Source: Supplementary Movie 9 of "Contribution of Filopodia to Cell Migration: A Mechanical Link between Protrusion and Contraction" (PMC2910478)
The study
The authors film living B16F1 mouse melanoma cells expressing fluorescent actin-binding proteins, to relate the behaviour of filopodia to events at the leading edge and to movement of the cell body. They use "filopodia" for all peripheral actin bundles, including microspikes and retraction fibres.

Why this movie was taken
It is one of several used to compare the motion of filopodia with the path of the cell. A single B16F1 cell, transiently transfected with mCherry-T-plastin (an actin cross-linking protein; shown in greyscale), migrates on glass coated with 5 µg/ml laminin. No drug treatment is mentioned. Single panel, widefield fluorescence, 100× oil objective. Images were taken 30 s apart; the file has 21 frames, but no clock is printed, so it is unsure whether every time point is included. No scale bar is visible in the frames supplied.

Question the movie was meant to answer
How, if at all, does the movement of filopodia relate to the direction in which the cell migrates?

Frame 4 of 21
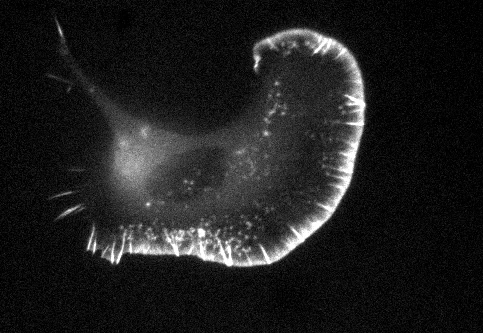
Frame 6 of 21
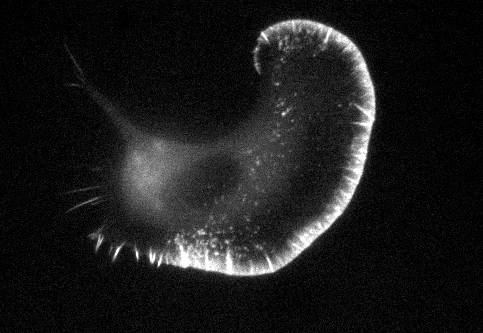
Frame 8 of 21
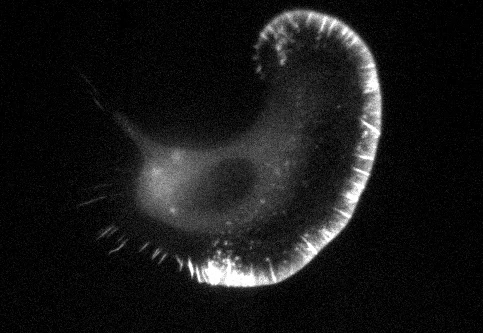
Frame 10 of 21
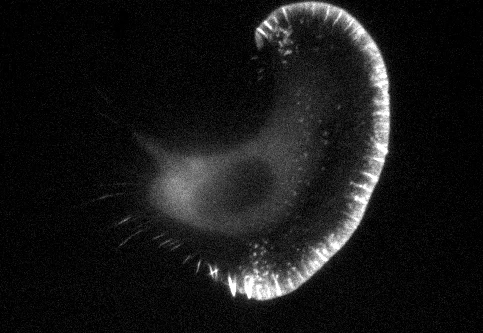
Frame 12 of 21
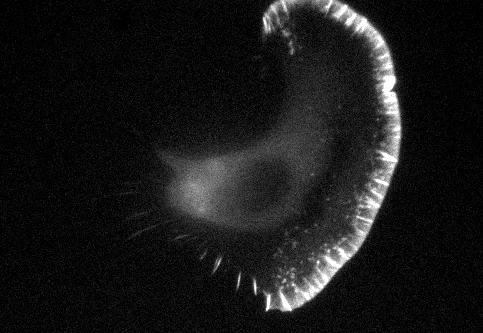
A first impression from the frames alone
Clouds of T-plastin puncta form behind stretches of lamellipodium that later break down. Seen: puncta lie behind the lower flank in frames 3-5, and that band is losing its continuity by frames 6-8. A cloud then lies behind the flank corner in frames 12-14, and the band there is lost by 15-17. Another lies behind the lower lobe in frames 15-19, and both band and puncta are gone there by 21. The free end also carries puncta while its trailing band fragments. The notes treat puncta as remnants, but in several places they are present before the band goes. Inference: they could mark early meshwork breakdown, local compaction by myosin, or new adhesion- or endocytosis-linked actin. If so, they would predict where the cell is about to stop protruding, and hence its turn, better than bundle drift does. Counter-evidence: the notch becomes rich in puncta without losing its band within the movie.

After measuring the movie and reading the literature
Actin dots do not forecast edge collapse
In one crawling melanoma cell, dots of an actin cross-linking protein lie behind parts of the front that later collapse, but they lie just as often behind parts that survive, so in this movie they do not forecast where the front fails.

What cannot be settled comes first. One cell and one travelling breakdown are on film, with no marker for myosin, adhesion or clathrin. Cause and identity of the dots are untested.

The dots are real. They lie behind a bright band at the lower flank, its corner and the lower lobe, and in 3 of 3 of these regions the band fades afterwards. They are therefore not only remnants. Frame 2 is defocused and frame 1 soft, so the first cloud's birth was not seen. Breakdown starts at one corner and travels along the edge with dots mostly 80-180 pixels ahead, so these regions are one event.

The forecast is not supported. Two to four frames ahead, dots behind a point predicted its loss no better than shifted positions (AUC 0.38-0.45), whereas nearness to the existing break gave 0.87-0.89. At two frames, 53 of 517 punctate points were lost against 79 of 364 others. At six frames the balance tips the other way, 138 of 395 against 82 of 282. Close to the break, the six-frame AUC is 0.62 and above 0.5 in 6 of 9 frames, but within its null (p = 0.13). The notch, 1 of 1, fills with dots and keeps its band.

Three of five other movies show dots. In Movie 2, one cell, they contain actin and stay put for several frames. A gap opens at a densely dotted place, and its three-frame AUC is 0.75, but band brightness predicts better and other dotted sectors keep their band. In Movie 1, interior actin dots fall from 50 to 3 before the cell shrinks, the opposite order. In a two-colour movie the green label, probably myosin, is clearly raised at red dots in 1 of 5 frames, weak evidence against compaction by myosin.

The plainest reading for this cell is actin-associated foci behind living lamellipodium, perhaps with bases of microspikes. They come before breakdown because breakdown sweeps along an edge that already has them. Whether they are podosome-like, ventral actin spots or endocytic plaques is inference, and later clouds may differ from Movie 2's since their motion could not be followed.

The paper uses this movie for lateral filopodia and turning; Figure 8 says nothing of these dots, nor do Figures 4 and 7. Ventral actin spots and waves in B16-family cells are published. What remains is a one-cell description that would need many cells, TIRF and faster frames.

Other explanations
1. Puncta specifically mark or cause coming breakdown, about 10%. For: order in 3 of 3 lower-edge regions; 6-frame hint; f2 failing sector had the highest count, 15, at frame 45. Against: null or inverse at 2-4 frames; 6-frame near-break p = 0.13; f2 sectors with 10-17 spots at frame 47 and a bright band (88-106) were still banded, if dimmer in some, at frame 50; notch. 2. Only remnants of collapse, about 5%: puncta are present while the band is bright. Debris shed behind a living band from microspike bases stays possible; the paper says lateral filopodia disappear in the transition zone. 3. Myosin compaction, about 10%: myosin not imaged here. In f5, whose green channel I take to be myosin II from the paper's description but is unlabelled, green is not clearly enriched at red spots in 4 of 5 frames (-0.72 to -0.08; only slightly above all shifts in frame 31) and is enriched in 1 of 5 (frame 26: 0.51 against -0.86 to -0.22). Weak evidence against, one cell. 4. Focus or display artefact, about 5%: focus changes visibility, but rich and poor stretches share frames. 5. Disappearance of puncta, not their presence, precedes collapse, about 5%: in f1 interior spots fall from 50 (frame 10) to 3 (frame 19) while area stays about 36,000 px, then area shrinks from frame 25; sharpness drifts only from 0.031 to 0.029 over that fall, but these spots lie deeper and it is one cell.

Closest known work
Nearest: PMC3206032 (passages opened): ventral F-actin spots and waves followed by integrin in U2OS and B16-F10, reported earlier in B16. Same: actin foci away from the edge in B16-family cells. Differs: moving features larger than 1.5 square micrometres, no plastin or band loss in the passages read. What is left: T-plastin foci travelling ahead of an edge breakdown, seen in one cell and without predictive value. PMC2821400 (opened): L-plastin in focal adhesions and podosomes, another isoform. PMC5730206 (opened): IQGAP1 marks retracting B16 areas, not foci before loss. PMC7239657 (opened): defines B16-F1 lamellipodial persistence until collapse; no puncta among the search words. Source: PMC2910478.

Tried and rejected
Looser spot filter: AUC 0.22-0.61, counts microspike bases; not used for the main claim, and its short-lag link with protrusion is therefore weak. In its 80-160 px stratum loss was higher at punctate points (25% versus 16% at 4 frames; 9% versus 0 at 2), against my reading. Stricter filters gave 0.38-0.60 overall and up to 0.67 near the break at 6 frames; the null there was then run only for the first strict filter, p = 0.13. f2 sector AUC 0.75/0.56/0.55 at 3/6/10 frames from 15-23 lost sector-frames of essentially one gap plus weak edge; band brightness gave 0.90/0.81/0.67. Late-cloud tracking failed. A check returned nothing and was rerun. Eight literature searches were used; absence from print is not established.

